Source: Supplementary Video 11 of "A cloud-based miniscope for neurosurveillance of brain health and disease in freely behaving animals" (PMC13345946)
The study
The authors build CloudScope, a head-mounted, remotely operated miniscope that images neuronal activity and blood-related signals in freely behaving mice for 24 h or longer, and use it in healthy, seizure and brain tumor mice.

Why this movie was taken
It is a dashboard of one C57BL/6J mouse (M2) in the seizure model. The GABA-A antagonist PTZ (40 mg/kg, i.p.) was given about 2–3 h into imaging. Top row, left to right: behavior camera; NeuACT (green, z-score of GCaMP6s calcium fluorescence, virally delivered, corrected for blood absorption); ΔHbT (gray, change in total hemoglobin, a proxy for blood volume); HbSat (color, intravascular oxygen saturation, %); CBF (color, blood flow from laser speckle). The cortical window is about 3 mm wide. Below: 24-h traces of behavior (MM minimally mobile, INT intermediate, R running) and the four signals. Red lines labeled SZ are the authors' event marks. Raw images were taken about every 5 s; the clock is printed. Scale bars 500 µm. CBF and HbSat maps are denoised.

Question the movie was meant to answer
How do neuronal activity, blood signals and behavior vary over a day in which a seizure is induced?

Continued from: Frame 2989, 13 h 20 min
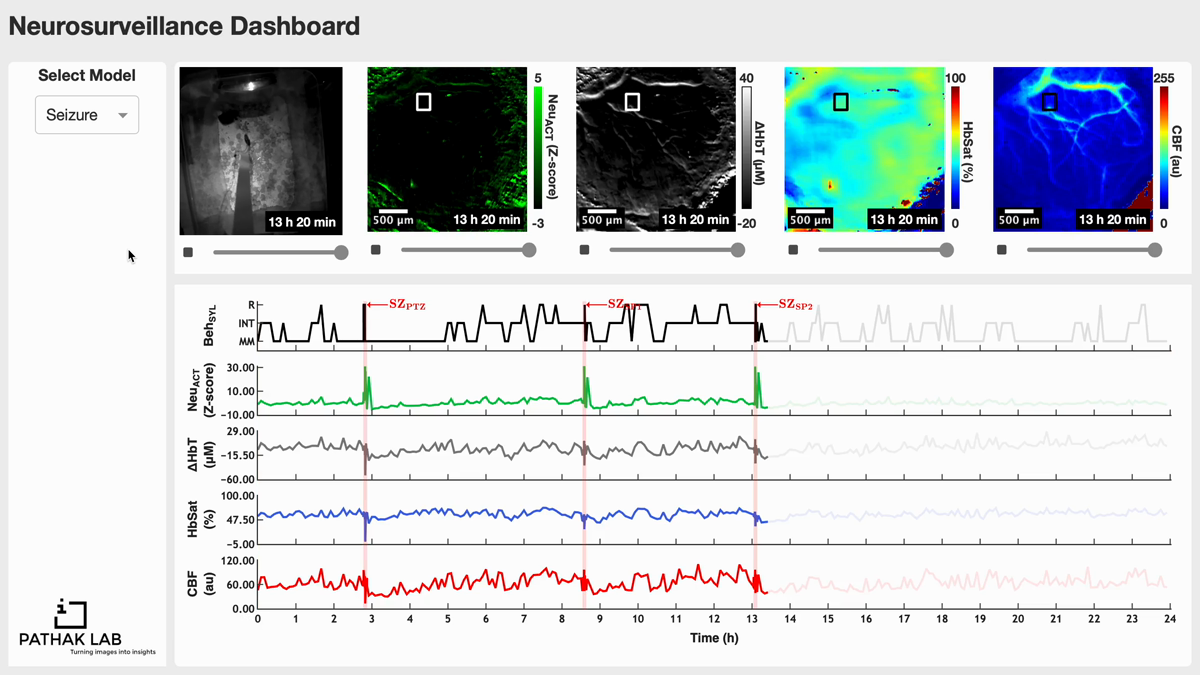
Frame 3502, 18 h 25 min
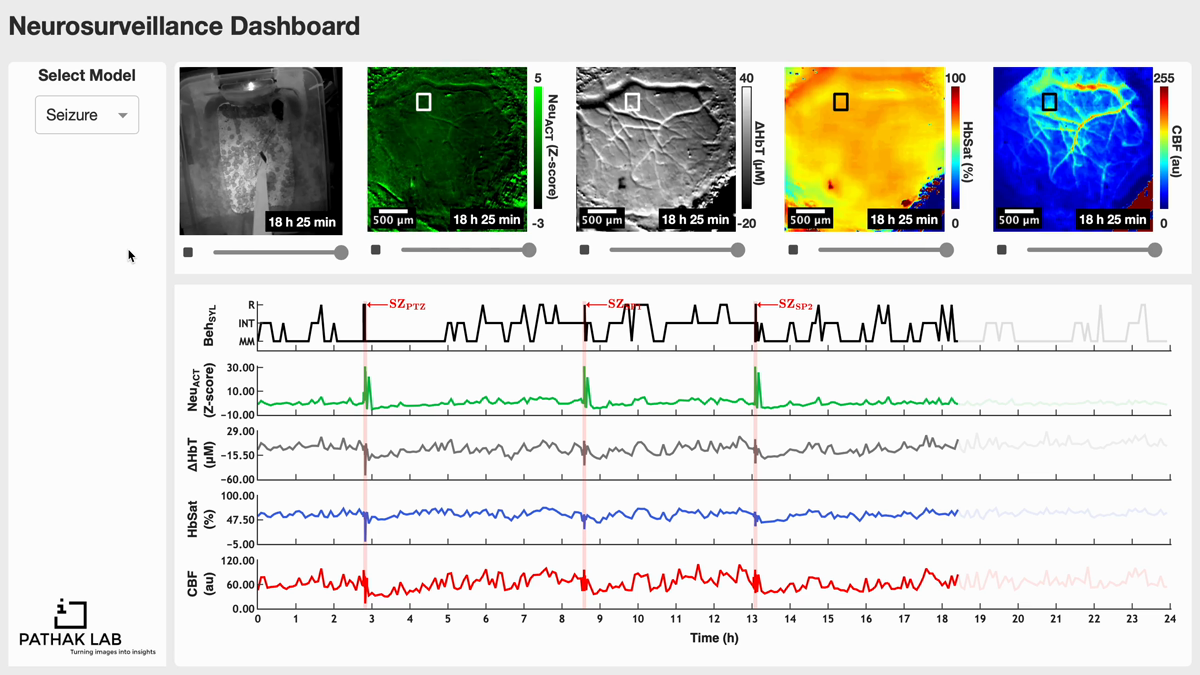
The cortex comes through its third depression with no fourth seizure-scale discharge. Until about 13 h 50 min neurons, flow and oxygenation all stay low, with HbSat near 45% and CBF near 45. At 14 h 00 min, as the mouse stirs, all rise together, about 55 min after SP2, much like the first upswings after PTZ and SP1. Flow then sinks back to about 50 and neurons dim, yet HbSat stays near 60%, consistent with reduced oxygen use, as around 4 h.

Activity and supply then rise and fall together. Both strengthen by 15 h 05 min, both are lower at 15 h 50 min with HbSat near 45–50%, and by 17 h 35 min neurons brighten broadly as small branches regain strong flow. The mouse alternates between stillness and running, so arousal probably drives much of this, and low-flow periods need not all be postictal constriction.

At 18 h 25 min the coupling loosens: neurons dim, yet blood volume and flow are high and HbSat nears 70%. Vessels may still be dilated after a running bout, or dilated by neuromodulators or sleep. High blood volume could also dim GCaMP if absorption is undercorrected.

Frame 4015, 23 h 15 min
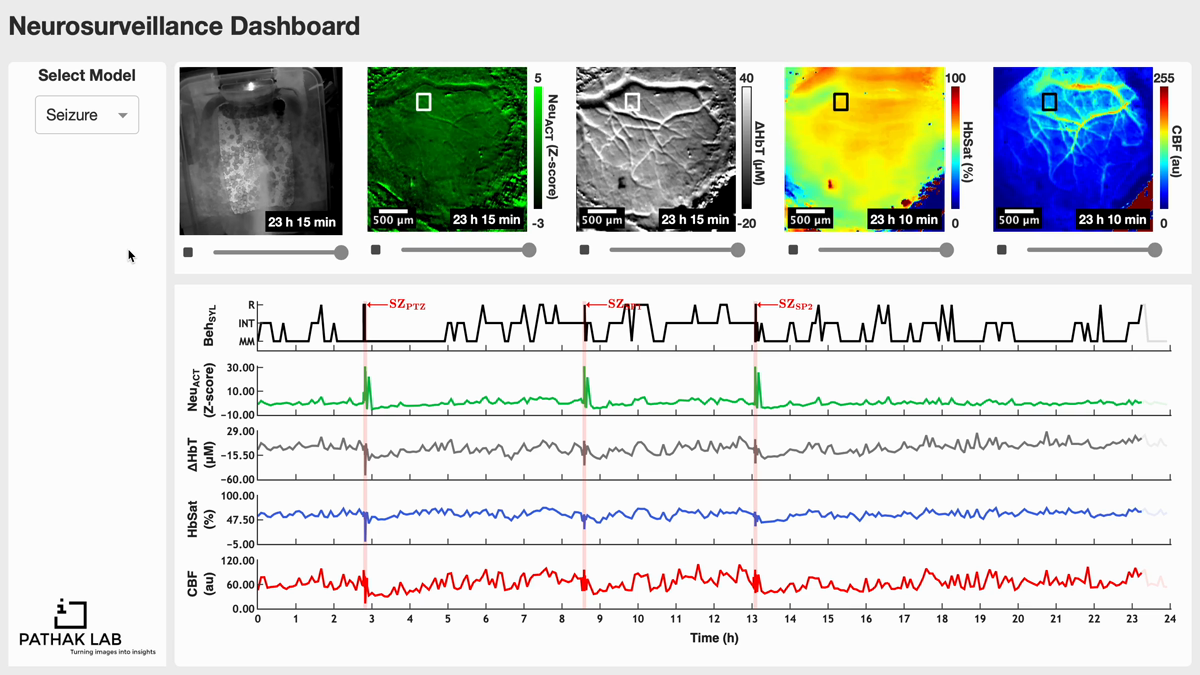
The cortex passes about ten hours after SP2 without a fourth seizure-scale discharge, and its vessels remain able to dilate widely. Mean NeuACT stays within a few units of zero, so this excitability appears contained, though hidden short events could fall between samples.

Supply still swings with state. At 19 h 10 min blood volume and flow are low and HbSat is roughly 45%, although neurons are not silent. Near 20 h 45 min the opposite happens: ΔHbT reaches about 25, its highest of the day, CBF about 90 and HbSat above 70%, while mean NeuACT stays near zero and the mouse has been minimally mobile for most of an hour. Five minutes later these have largely subsided. Running cannot explain that dilation. Sleep could: in mice, NREM and REM sleep bring large rises in blood volume and arteriole diameter [PMC7758068], though sleep was not measured here. This supports the looser coupling at 18 h 25 min.

Neurons brighten broadly by 22 h 25 min. Near 23 h 15 min blood volume and small-branch flow rise strongly, with mean CBF near 90, around a running bout: probably arousal again. ΔHbT ends above its pre-drug level, perhaps through circadian change or signal drift, so lasting vasoconstriction no longer dominates.

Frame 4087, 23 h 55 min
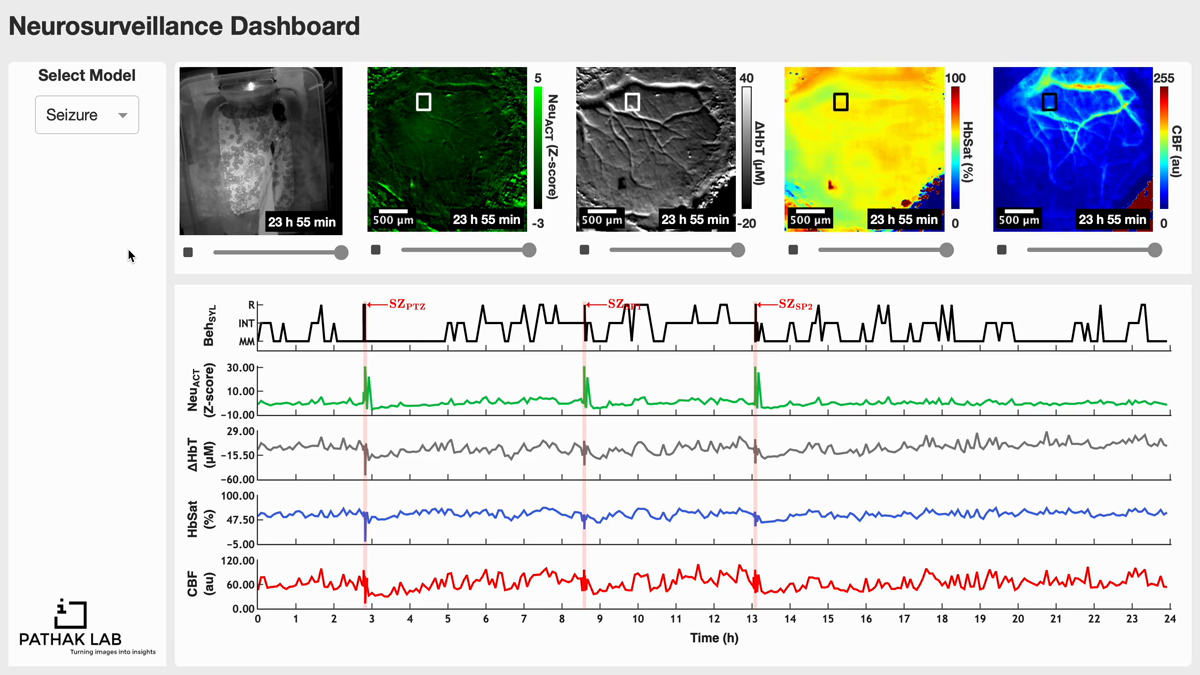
The cortex ends the day by riding down from a last running-related surge into quiet rest, with no sampled fourth discharge. At 23 h 20 min, neurons brighten across the window, vessels fill and HbSat reaches roughly 72–75%, so arousal-linked dilation still delivers more oxygen than neurons use. Five minutes later all four signals have fallen together, and the mouse settles into minimal mobility.

Neurons brighten modestly at 23 h 35–40 min while HbSat stays near 55–60%, so moderate activity need not bring a large oxygen surplus. At 23 h 45 min the vessels open without running: CBF rises to about 76 and HbSat to nearly 70% although the mouse is still and neurons are no brighter. Flow and volume then ease, and by 23 h 55 min neurons are much dimmer with HbSat about 60%. With no discharge beforehand and mean CBF near its pre-drug level, this quiet looks unlike postictal depression; sleep or lower oxygen use could explain it, though sleep was not measured.

Blood volume falls back toward its pre-drug range, so the high level near 23 h 15 min was probably mostly running-related. Resting supply has largely recovered, but this does not show that seizure susceptibility has gone.

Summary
GABA-A inhibition keeps cortical excitation brief, while neurovascular coupling matches blood supply to demand. Before PTZ, neuronal activity, flow and oxygenation rose together around running. At about 2 h 49 min neurons discharged across the window (NeuACT near 30). Flow rose, then collapsed, and saturation fell toward zero as a front of lost blood volume swept the window, probably because arterioles constricted behind a travelling wave. Silence followed, flow briefly returned and then sank to about 35, and recovery took about two hours.

Seizure-scale discharges returned at about 8 h 34 min and 13 h 04 min without another visible PTZ dose. In both, flow first rose, then the same front crossed, with milder oxygen loss than after PTZ. Depression and delayed low flow followed again. The apparent second surges at 2 h 55, 8 h 40 and 13 h 10–15 min repeat samples from the preceding discharge, so they are not further events. From about 14 h, activity and supply mostly varied with behavior, with some dilation at rest, and no fourth discharge was sampled. By 23 h 55 min, resting supply was near pre-drug levels.

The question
The movie answers this partly. It shows clearly that running usually brings modest rises in activity, flow and oxygenation (7 h 30 min, 23 h 20 min), whereas seizures bring far larger activity, then supply failure (2 h 50 min, 8 h 36 min, 13 h 08 min) and lasting low flow (3 h 05 min, 9 h 10 min, 13 h 20 min). Behavior tracks seizures poorly: the mouse stopped running as the PTZ discharge peaked, but ran during part of SP2. The authors' separate healthy day of this mouse stays at or below a NeuACT of about 6 with no discharge, which supports calling these events abnormal. One seizure-model mouse, sparse sampling outside marked windows, several unseen minutes after each window and no EEG leave the mechanism and PTZ's role in the later events unresolved.

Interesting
First, a front of lost blood volume and saturation crosses the window during every discharge, always from the side opposite the marked box, at roughly 9–11 mm/min. In the wider-scale maps of SP1 and SP2, calcium dips ahead of it and climbs as it arrives. Spreading depolarization fits: after PTZ seizures in rats it appears in cortex about 21–28 s from onset and travels at 3–9 mm/min [PMC13607438]. I am confident of the front, moderately of its cause; DC-coupled electrodes would decide.

Second, oxygen failure differs although NeuACT peaks near 30 each time: saturation approached zero after PTZ, but reached about 28% and 35% later. SP2 lasted slightly longer than SP1. Discharge amplitude alone may therefore not set the shortfall; PTZ's systemic effects could add to it. Confidence is moderate, because GCaMP may saturate. Recording blood pressure, breathing and EEG would test this.

Third, constriction seems to come twice: seconds into each discharge, and again minutes after flow has rebounded. Other mouse work finds COX-2 needed only for the prolonged phase [PMC7566700]. Later, near 4 h and 14 h 10 min, saturation stays near or above 60% while flow is still low, suggesting neurons use less oxygen. Confidence is moderate. Measuring tissue oxygen and estimating oxygen consumption, with and without COX-2 inhibition, would separate demand from supply.

